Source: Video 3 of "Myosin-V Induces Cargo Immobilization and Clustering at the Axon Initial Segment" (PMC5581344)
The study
The authors use chemically induced dimerization to attach chosen motor proteins to cargoes in living cells at a chosen moment, and ask how the actin-based motor myosin-V affects cargo transport, particularly in the axon.

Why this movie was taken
It tests a cargo that travels into the axon on its own. Cultured rat hippocampal neurons express Rab3c fused to tdTomato and FKBP, which marks Rab3 vesicles, and a truncated myosin-Vb fused to FRB. Adding rapalog links FKBP to FRB and so couples myosin-Vb to the vesicles. A single panel of Rab3 fluorescence is shown with inverted contrast (dark = bright signal); the caption places the view in the proximal axon. The text says Rab3 vesicles were imaged with a 100x objective. One frame every 10 s for 40 min; the printed clock reads min:s, and the label "+ Rapalog" marks frames after the drug was added. No scale bar is visible in the first and last frames.

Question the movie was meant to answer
Does coupling myosin-Vb to Rab3 vesicles change their distribution or movement in this region, and if so how, when and where?

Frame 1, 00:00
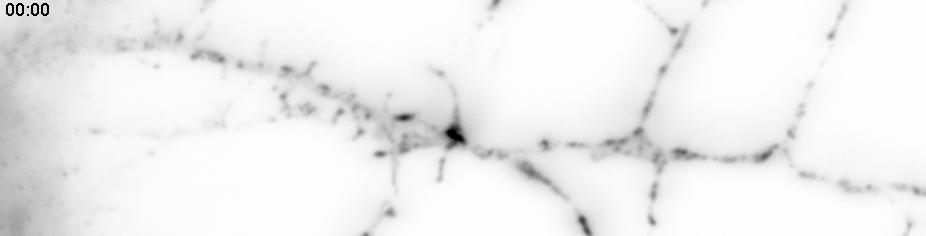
Rab3c marks secretory and synaptic vesicle precursors, which this hippocampal neuron sends into its axon. In other work, kinesin-3 motors (KIF1A/KIF1Bβ) carry Rab3 vesicles outward along axonal microtubules, dynein can return them, and many pause at branch points and presynaptic boutons. Myosin-V instead walks toward the barbed ends of actin filaments, which in axons lie in submembrane rings, patches and filopodia. The truncated myosin-Vb here should be unable to bind its usual cargo and stay off the vesicles until rapalog joins FRB to FKBP. The experiment therefore asks whether an added actin motor stalls, anchors or redirects vesicles that microtubule motors are already moving.

Before the drug, Rab3 vesicles already populate the axon and its branches: puncta dot the shaft from the hazy region, probably the out-of-focus cell body, to the distal branches, so delivery has been working without coupled myosin. Their distribution is uneven. One branch point holds a dense pool, with fainter signal extending into the thin processes leaving it, and other junctions and swellings hold smaller ones. Short side protrusions nearer the presumed soma also contain Rab3, so its later presence there would not by itself indicate myosin action. A single frame cannot tell moving vesicles from parked ones.

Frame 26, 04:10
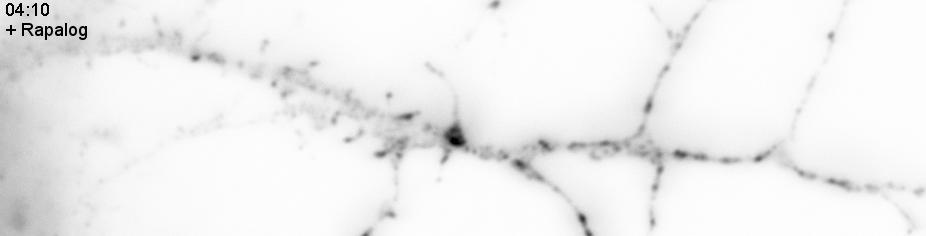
Before rapalog, Rab3 vesicles were already circulating through a largely fixed set of stopping places, and the first minute or so of drug has not clearly altered this. Along the axon shaft and its branches, the pattern of puncta is reshuffled, as expected if microtubule motors keep vesicles moving, although individual vesicles cannot be followed reliably at this spacing. The shaft between the dense branch point and the next junction carries more Rab3 than at the start, but this was evident by 02:50, before the drug label, so it is baseline traffic. The ascending distal branch likewise lost several puncta before the drug.

The dense branch-point pool persists, so vesicles there are either retained or replaced as they leave. The short side protrusions also held Rab3 throughout. The drug label first appears at 03:20, so rapalog has been present for only about 50–60 s; FKBP–FRB coupling is probably still building, and the lack of clear arrest or redistribution does not yet argue against a myosin-V effect.

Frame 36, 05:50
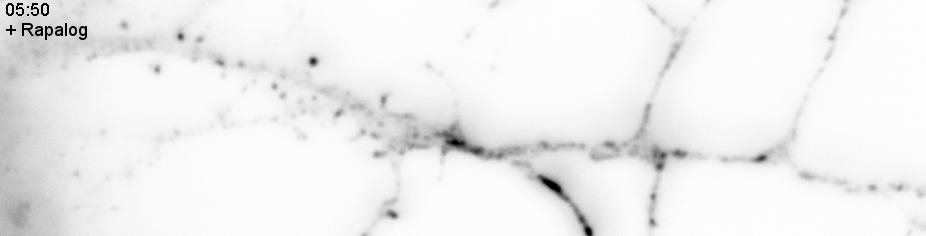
Rab3 vesicles are now changing their pattern, within about three minutes of rapalog. A very dense cluster enters view along the descending branch by 05:00 and shifts stepwise toward the junction with the main axon, lengthening by 05:50. This looks like vesicles gathering into a group that creeps toward the parent axon. Coupled myosin-V holding them in an actin-rich patch could explain the gathering, while dynein could supply the movement, but neither is visible and a mobile axonal swelling is an alternative.

The branch-point pool, which I described as persistent, has shrunk since 04:30, as Rab3 spreads into the adjoining shaft, so its vesicles were not permanently anchored. Closer to the presumed soma, Rab3 now sits more in compact spots beside the shaft, one much stronger than before. That would fit delivery to barbed ends at protrusion tips, though focus may contribute. Distal branches still hold puncta but look somewhat depleted.

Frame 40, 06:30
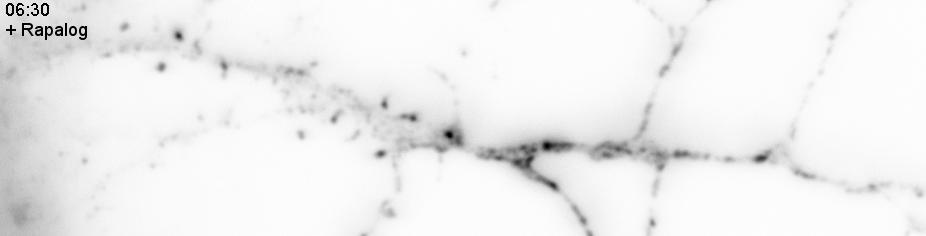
Rab3 vesicles are more mobile, not less, about three minutes into rapalog. Their pattern from one frame to the next changes more than it did before the drug, most strongly toward the presumed soma (correlation over 10 s down from about 0.92 to 0.77) and less beyond the branch point (0.95 to 0.88). Coupled myosin-V pulling vesicles between tracks could do this, but so could handling during drug addition.

The dense cluster in the descending branch reaches its junction with the main axon and breaks up within 10 s. A compact mass then appears in the shaft at 06:10, spreads, and lies on the distal side of the junction by 06:30, so the likeliest reading is a group that entered and turned outward. This weakens my idea of a myosin-V anchor there; microtubule motors or a moving swelling fit better, and smaller groups still follow in the branch.

Nearer the presumed soma, the strong spot I took as possible delivery to a protrusion tip drew back to the shaft and faded, so it was not stable. Other compact spots beside the shaft last for several frames, though, and the branch-point pool has condensed at the base of a thin process. That could be early actin-based capture, but most spots predate this interval.

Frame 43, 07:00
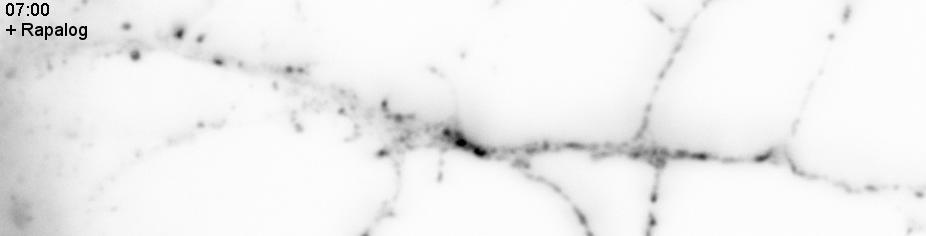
Rab3 vesicles are now collecting on the soma-facing side of the descending-branch junction, about four minutes into rapalog. The mass just beyond that junction disperses by 06:40, as the near end of the branch empties. Rab3 then streaks through the shaft toward the presumed soma, condenses there by 06:50, and forms two dense masses beside the old branch-point pool by 07:00. My earlier reading of a group turning outward was therefore at best a brief excursion; net movement here now looks retrograde. Dynein could carry vesicles inward, with coupled myosin-V perhaps slowing them in local actin, but a contracting or moving swelling remains possible.

Nearer the presumed soma, one off-shaft spot creeps steadily back toward the shaft while its strong neighbour stays put. Rab3 also brightens near the end of a short process below the branch point at 07:00, a possible barbed-end delivery that needs to last. Distal branches still exchange puncta, so there is no general arrest.

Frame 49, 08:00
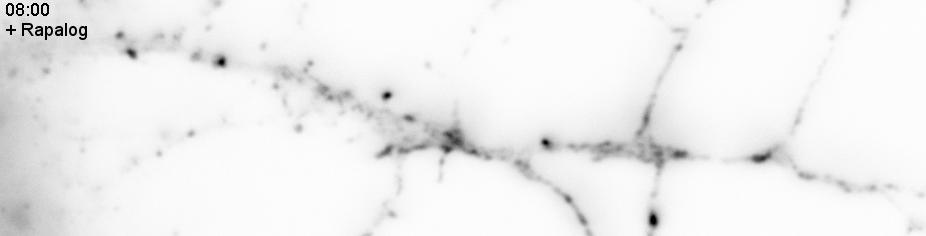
About five minutes into rapalog, Rab3 vesicles repeatedly gather into compact groups and disperse, with no stable capture. The two masses at the branch-point pool merge by 07:10, then largely loosen by 07:30, so that accumulation was transient. In the short process below, Rab3 leaves the tip, condenses nearer the base by 07:50 and is gone from there by 08:00 as the adjoining shaft fills. My possible barbed-end delivery there therefore did not last.

On the opposite side of the shaft, an elongated group collapses toward the shaft, then a compact spot appears farther out, faintly at 07:40 and stronger through 08:00. This is a better candidate for myosin-V carrying vesicles into a filopodium, although two frames of strong signal prove little.

From 07:40, Rab3 is missing from a shaft segment beyond the pool, with a dense spot at its distal edge. That spot sits where Rab3 already gathered before the drug, so an established stopping place that keeps its vesicles while the shaft beside it empties is the simplest reading; coupled myosin may add to the holding. A dense mass also forms at 08:00 in a different descending branch, the one leaving the next junction farther out, so regrouping continues elsewhere.

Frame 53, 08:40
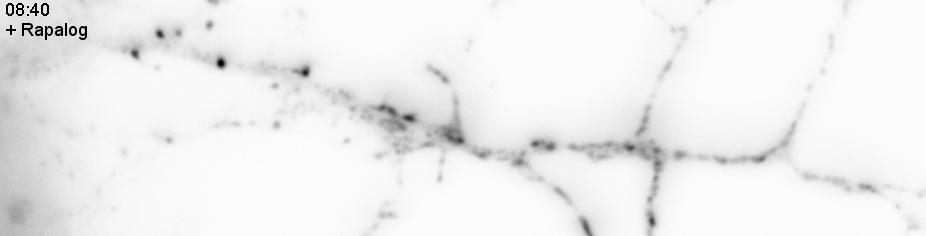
About five and a half minutes into rapalog, Rab3 vesicles can still leave an apparent capture site abruptly. The spot beside the shaft, my better candidate for myosin-V delivery into a filopodium, strengthens and holds through 08:30. By 08:40 it is gone and elongated groups lie along the adjacent shaft edge. It was therefore held for a little under a minute, then probably returned when its protrusion collapsed or the vesicles were pulled back; coupling has not locked it in place.

At 08:40, Rab3 suddenly fills the thin process rising from the branch-point pool, with an elongated group in its bent outer part. Myosin-V entry along filopodial actin is plausible, but so is ordinary transport into a fine branch, and one frame is too little. Nearer the soma, another spot compacts at the shaft edge from 08:20 and persists, beside the long-lived one.

Farther out, the dense edge spot loosens and Rab3 refills much of the gap, as expected if the gap was only a brief shortage of vesicles in an intact shaft. The mass in the farther descending branch also spreads, so regrouping remains reversible.

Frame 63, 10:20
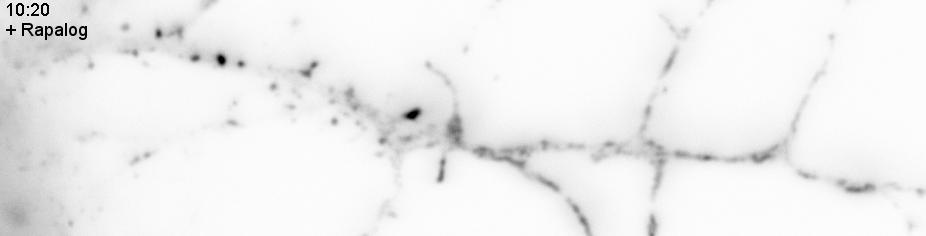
Seven minutes into rapalog, Rab3 vesicles are being recaptured at sites that recently released them, so capture looks recurrent and sometimes stronger, but still reversible. Beside the shaft near the branch-point pool, elongated groups collapse into a compact cluster by 09:30, close to the site that emptied at 08:40. It strengthens and stays through 10:20, ending tilted away from the shaft while the neighbouring shaft thins. Nearer the soma, a bright round spot also reappears off the shaft from 09:20 to 09:40, in the same place as the protrusion-tip spot that drew back at 06:10, then returns to the shaft within 10 s. Repeated filling of one protrusion tip makes coupled myosin-V moving vesicles toward barbed ends more plausible, though actin is unseen.

In the thin ascending process, Rab3 reaches the tip by 09:00 but mostly leaves by 09:30, so that entry was brief. The short process below shifts between base and tip, then fills distally at 10:20. The long-lived spot nearer the soma also loosens around 09:10 and re-forms, so it was not continuously anchored.

The distal axon still reshuffles puncta, with no general arrest. Competing microtubule motors or moving protrusions could explain the releases.

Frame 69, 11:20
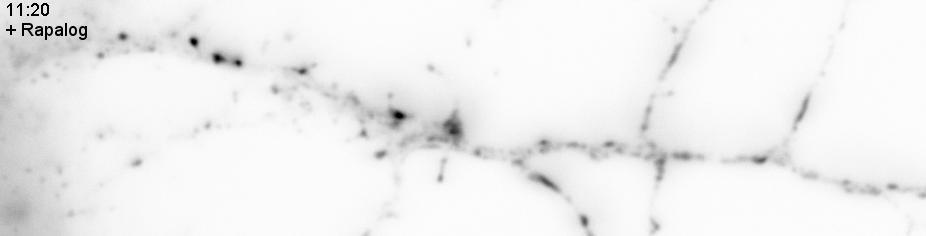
Eight minutes into rapalog, Rab3 vesicles are held in one cluster for longer than before, but the site of holding is not fixed. The dense cluster beside the shaft, gathered by 09:30, stays compact throughout while creeping toward the soma along the shaft edge, and ends slightly weaker. Vesicles tethered by coupled myosin-V in a moving or retracting protrusion would fit; a slow dynein pull on a partly anchored group would also fit.

The short process below the branch point empties within 20 s, despite having filled distally at 10:20, then a weaker tip spot returns by 11:00 and remains. The ascending process, refilled by 10:20, loses Rab3 from its stalk while a faint tip spot persists and its base repeatedly condenses. Tip retention is suggestive of barbed-end accumulation, though amounts are small.

Nearer the soma, the long-lived spot keeps a smaller neighbour on its distal side. On its soma side, Rab3 draws in along a fine protrusion at 11:00–11:10 and condenses into a new round spot by 11:20. The protrusion tip that filled at 09:20 fills again from 10:30 and drains by 11:20. Farther out, elongated groups appear in the descending branch and, from 11:10, the distal ascending branch, so vesicles still redistribute there.

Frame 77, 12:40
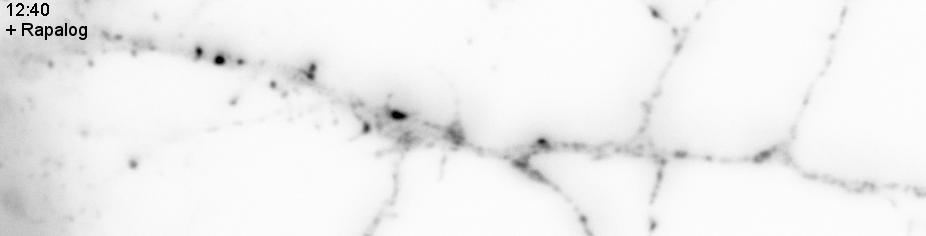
Nearly ten minutes into rapalog, Rab3 vesicles seem to be exchanging between moving groups and a few recurring holding sites. The cluster that had stayed compact unravels by 11:50 into elongated groups along the shaft edge, then re-forms by 12:40 close to where it was lost. A recurring local actin patch or protrusion engaging coupled myosin-V could explain this better than permanent anchoring. Across the shaft, one side spot fades as its neighbour strengthens sharply at 12:00 and persists, somewhat weaker, at the base of a fine protrusion.

In the short process below the branch point, Rab3 draws back to the base at 12:00 and largely empties by 12:40, so the tip retention I noted did not last. Nearer the soma, the long-lived spot stays but changes partners: its distal neighbour is lost by 11:30, apparently joining it, while the new soma-side spot strengthens and then partly weakens. Another side spot compacts by 12:30.

The group in the distal ascending branch moves inward to its junction by 11:50, then thins, consistent with dynein. Rab3 also condenses in a side process off the other ascending branch and shifts outward, possible distal capture, though ordinary branch traffic would look similar.

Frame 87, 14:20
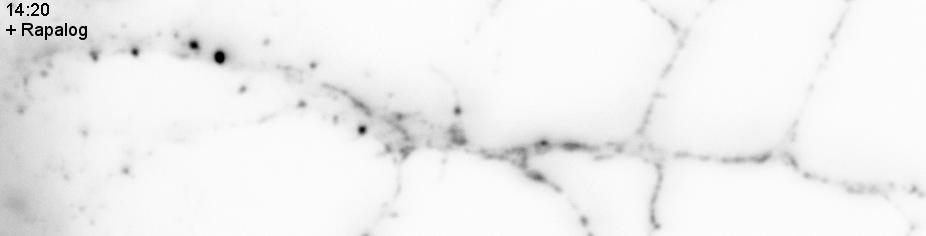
About eleven minutes into rapalog, Rab3 vesicles are separating into two behaviours: durable compact spots toward the presumed soma, and reversible gatherings around the branch point. The cluster beside the shaft sends a streak somaward at 13:10, recompacts by 13:50, splits by 14:00 and is gone by 14:20, when faint strands line the shaft on its soma side. This repeated unravelling and regrouping at one place fits a local actin patch engaging coupled myosin-V against microtubule motors, probably including dynein, though a shape-changing swelling remains possible.

The short process below fills by 13:30, condenses at its base by 13:50, then drains as the adjoining shaft brightens, again without tip retention. In the ascending process, a group lies in the outer part at 14:00, at the bend at 14:10, and as a round spot nearer the base at 14:20, so Rab3 there is drawn inward rather than held at the tip.

Toward the soma, the stronger member of the pair persists and grows, and the spot across the shaft compacts from 13:30 and holds. More isolated spots now flank the thinning shaft, the pattern expected if capture is strengthening there. The possible distal capture I noted in the side process weakens from 13:50.

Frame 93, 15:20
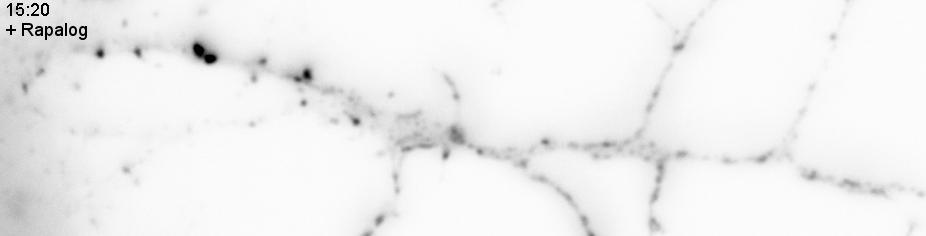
About twelve minutes into rapalog, Rab3 vesicles are consolidating at holding sites toward the presumed soma, while capture in fine processes near the branch point remains brief. In the long-lived pair, the weaker member strengthens from 14:50 as its partner creeps somaward along the shaft edge, and the two touch by 15:20. Vesicles may be feeding a shared actin-rich site through coupled myosin-V, although two protrusions drawing together would look similar. Farther along, a side spot moves in toward the shaft, and a dense spot condenses at the shaft edge only at 15:20, so its stability is untested.

In the ascending process, Rab3 runs outward within 20 s, sits as a compact tip spot from 14:40 to 15:10, then spreads back along the stalk. The short process below also gains a tip spot by 15:00, which returns to the base by 15:20. Such pauses suit barbed-end delivery followed by retrograde pull or actin flow. Beyond the branch point, dense stretches break into separate puncta, so traffic there continues.

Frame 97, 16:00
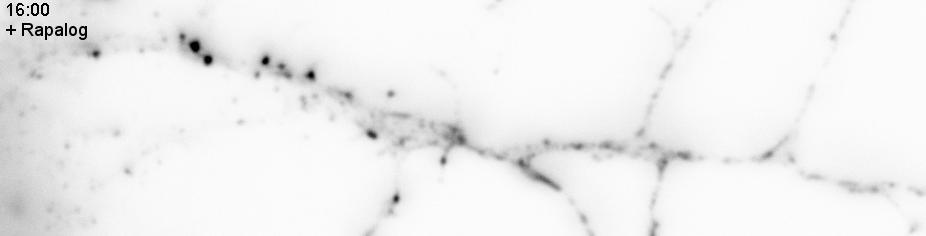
About thirteen minutes into rapalog, Rab3 vesicles can still travel as a dense group in the descending branch while compact spots accumulate nearer the presumed soma. In that branch, a group at the far visible end at 15:30 is close to the main-axon junction by 15:40, then slows and stretches into a streak reaching the junction by 16:00, leaving a thinner branch behind. This repeats the early inward movement: dynein is a likely driver, and coupling has not stopped it, although local actin capture or a moving swelling could explain the slowing.

Toward the soma, the touching pair fuses at 15:30 but separates into two round spots by 16:00, with a smaller third on their soma side. My shared-site reading is therefore weakened, yet vesicles stay held. The untested shaft-edge spot flattens at 15:50 but recompacts, and its neighbour strengthens from 15:40, supporting local retention. The ascending process drains to its base, while the short process below empties and regains a distal spot, so capture there remains reversible.

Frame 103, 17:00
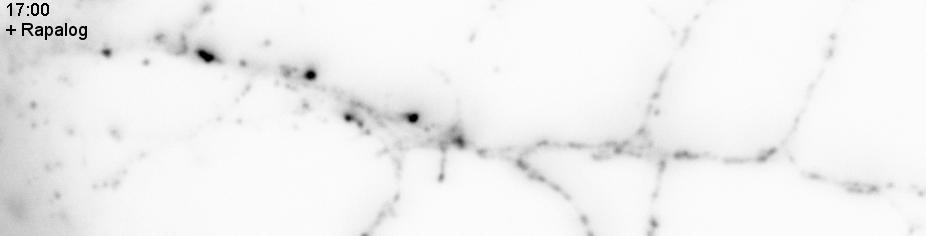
About fourteen minutes into rapalog, Rab3 vesicles are pooling into fewer, larger clusters along the axon toward the presumed soma. The two round spots that separated by 16:00 merge again by 16:20 and stay joined. Farther along, vesicles from a neighbouring spot spread, condense beside the long-lived shaft-edge spot and join it by 16:40; it enlarges and then holds. This is the clearest sign yet of one site gaining vesicles, as expected if coupled myosin-V keeps them at local actin, though Rab3 cannot distinguish actin capture from vesicles clumping together.

Capture is still not universal. An off-shaft spot draws back to the shaft along a stalk-like streak by 16:30 and spreads; a dense spot appears nearer the branch point only at 17:00. Across the shaft, another spot creeps somaward, then breaks into a string, probably under dynein's pull. The descending-branch streak disperses into puncta within the branch by 16:40, without clearly entering the main axon, so it does not fully repeat the early inward delivery. The short process below the branch point repeatedly regains distal Rab3.

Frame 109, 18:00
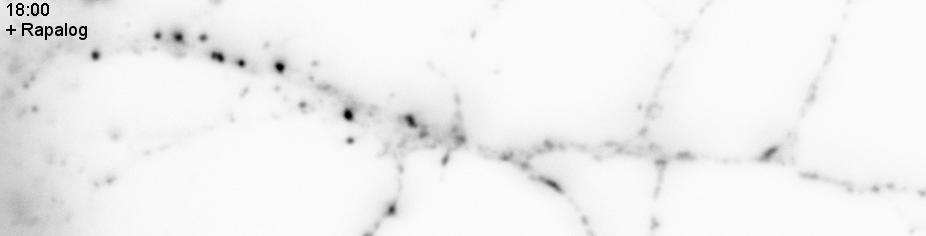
About fifteen minutes into rapalog, Rab3 vesicles are redistributing among a row of compact spots along the axon toward the presumed soma, which reverses the trend I described toward fewer, larger clusters. The enlarged shaft-edge cluster stretches at 17:10, recompacts, then splits by 17:40. Its soma-side part strengthens as the other part fades, leaving the dense spot displaced somaward by 18:00. The merged pair meanwhile sheds signal on its soma side, shrinks and shifts outward by about its own width, while spots on either side of it strengthen. The two clusters thus approach each other, so a single inward pull by dynein does not explain both; vesicles probably move between neighbouring actin-rich sites that engage coupled myosin-V, though splitting vesicle clumps or moving protrusions would look similar.

Closer to the branch point, the spot that appeared at 17:00 loosens from 17:30, while one across the shaft compacts and holds. The short process empties and partly refills, so retention there remains brief. Beyond the branch point, elongated groups still form in the branches, notably in the descending one from 17:40, so regrouping is not confined to the soma side.

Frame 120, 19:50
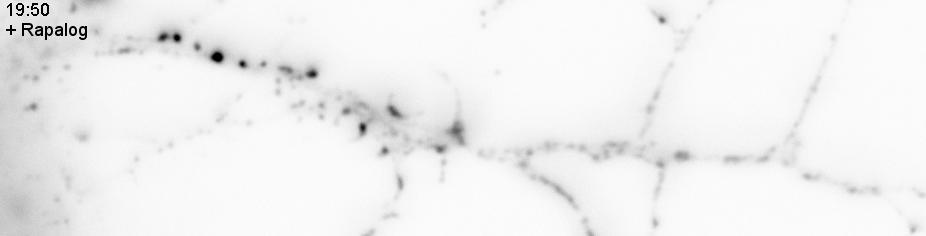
About seventeen minutes into rapalog, Rab3 vesicles show site-by-site stability: one cluster toward the presumed soma grows and holds while another, equally dense, falls apart. The growing cluster, the remainder of the former merged pair, strengthens by 18:20 and stays put through 19:50, as the shaft-edge spot on its distal side fades into streaks; a compact spot re-forms slightly farther out from 19:40. Vesicles may transfer between actin sites engaging coupled myosin-V, but clump exchange would look the same. The newer pair beyond, on its soma side, merges by 19:00 and separates by 19:50.

Nearer the branch point, a dense cluster persists to 18:40, then breaks into a string of puncta by 19:10, leaving one compact remnant. The small spot beside it draws close and disappears by 18:40, perhaps joining it, while a separate spot at the base of a side branch, already present by 18:30, holds its place. The short process fills distally, drains and refills within about 40 s, compacts near its base at 19:10, then empties again, more like repeated entry and return than capture.

In the distal axon, elongated groups disperse into evenly spread puncta by 19:00, so clustering is now concentrated toward the soma.

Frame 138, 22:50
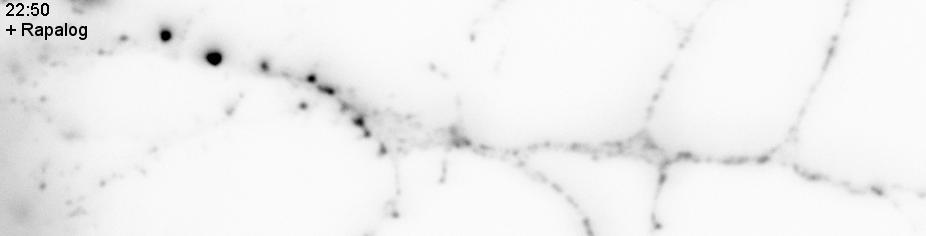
About twenty minutes into rapalog, Rab3 vesicles are held durably in two large clusters toward the presumed soma, while gatherings nearer the branch point still come apart. The pair merges into one round cluster by 20:50 and, unlike before, stays merged through 22:50; its larger neighbour also holds and ends clearly wider, as smaller spots around them thin out. Coupled myosin-V concentrating vesicles on local actin would fit, though vesicle clumping would too.

Across the shaft, another cluster compacts by 20:20 and survives about two minutes, then loosens into a chain along the shaft edge by 22:50. The group opposite it near the branch point also fades after 21:50. Apparent retention therefore still competes with release, probably through microtubule motors.

In the farther descending branch, not the one that carried the earlier groups, a dense elongated group forms by 20:50, shifts to its junction by 21:50 and then disperses, so my view that clustering had become confined to the soma side was premature. The distal axon still carries moving puncta, but less Rab3 than before the drug: about 60% in the main shaft beyond the branch point and under half in the first ascending branch, while the soma-side axon keeps its total.

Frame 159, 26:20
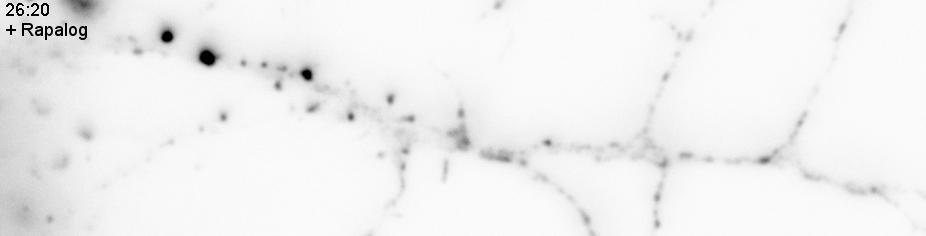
About twenty-three minutes into rapalog, Rab3 vesicles build a third dense cluster toward the presumed soma, while the two large ones persist and the bigger creeps somaward by about half its own width. The chain into which the earlier cluster had loosened condenses again by 23:20, so that loosening was not a final release. This new mass holds through 24:00, shrinks by 24:40 and stretches into somaward streaks by 25:10. Rab3 then compacts farther toward the soma by 25:40 and strengthens to 26:20, as the shaft behind empties. Dynein probably moves vesicles inward between holding sites, where coupled myosin-V may engage local actin; passive clumping could also make them compact.

Smaller spots now sit beside the thinned shaft, fitting capture at protrusions, though their actin is unseen. Beyond the branch point, elongated groups around the junction of the farther descending branch peak by 24:40, then disperse and leave this stretch paler. That may reflect inward loss, but distal branches still exchange puncta.

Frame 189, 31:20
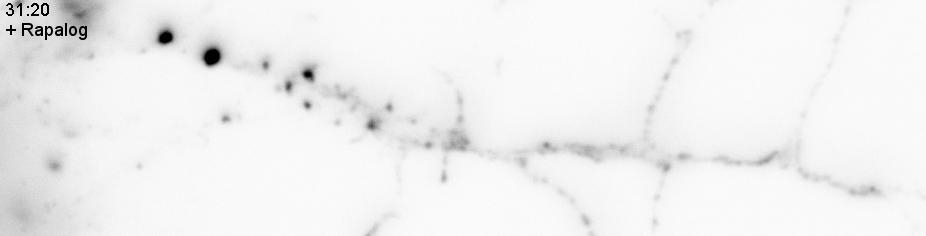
About twenty-eight minutes into rapalog, Rab3 vesicles remain locked in the two large clusters nearest the presumed soma, whereas the third cluster proves reversible. The smaller of the large pair keeps its place, and the bigger one's somaward creep has reversed: it drifts back outward by about a third of its width while still growing slightly. It is therefore loosely tethered, not steadily hauled toward the soma.

The third cluster strengthens by 27:10, stretches by 28:50 and weakens at 29:40 as elongated groups line the shaft, then recondenses in the same place by 30:30. Recapture at a fixed local actin site by coupled myosin-V would explain this, although reversible vesicle clumping would too. Beside the shaft, small spots persist near this site. Closer to the branch point, another compacts by 29:40 at the base of a fine curved protrusion and holds, ending more diffuse. Rab3 reaches the ascending process's outer bend at 29:40 but has left by 30:30, so retention there is still brief.

Rab3 fades in the distal ascending branch and the lower descending branch, while the main shaft beyond the branch point still carries it. Inward loss is possible, but bleaching or focus could contribute.

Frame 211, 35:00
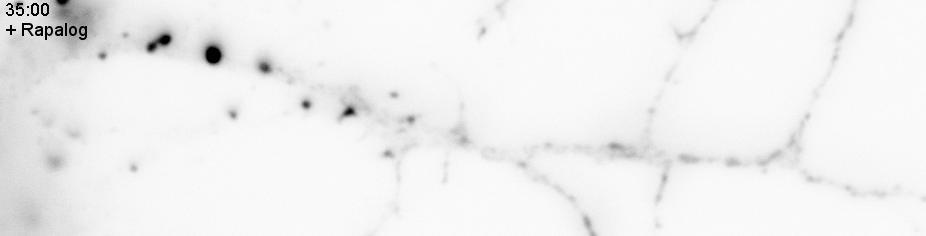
About thirty-two minutes into rapalog, Rab3 vesicles stay held in the larger cluster toward the presumed soma, but smaller clusters still dissolve and re-form. The other long-lived cluster gains a compact satellite on its soma side from 32:50 and ends as an unequal pair, by local vesicle arrival or splitting.

The third cluster strengthens at 32:00, spreads into a somaward streak by 32:30 and condenses farther toward the soma by 33:10, so its capture site is not fixed as I suggested. A nearby side spot stays in place throughout, whereas a cluster closer to the branch point stretches and recompacts somaward, becoming dense by 35:00. Dynein pulling vesicles between actin sites that engage coupled myosin-V would fit, as would moving clumps.

The branch-point pool condenses at 33:10, then thins. Rab3 refills the distal ascending branch and a dense group appears in the lower descending branch, so vesicles still reach both. The main shaft beyond the branch point nevertheless carries only about half its pre-drug signal while the soma-side axon keeps its own, which points to redistribution more than to even bleaching.

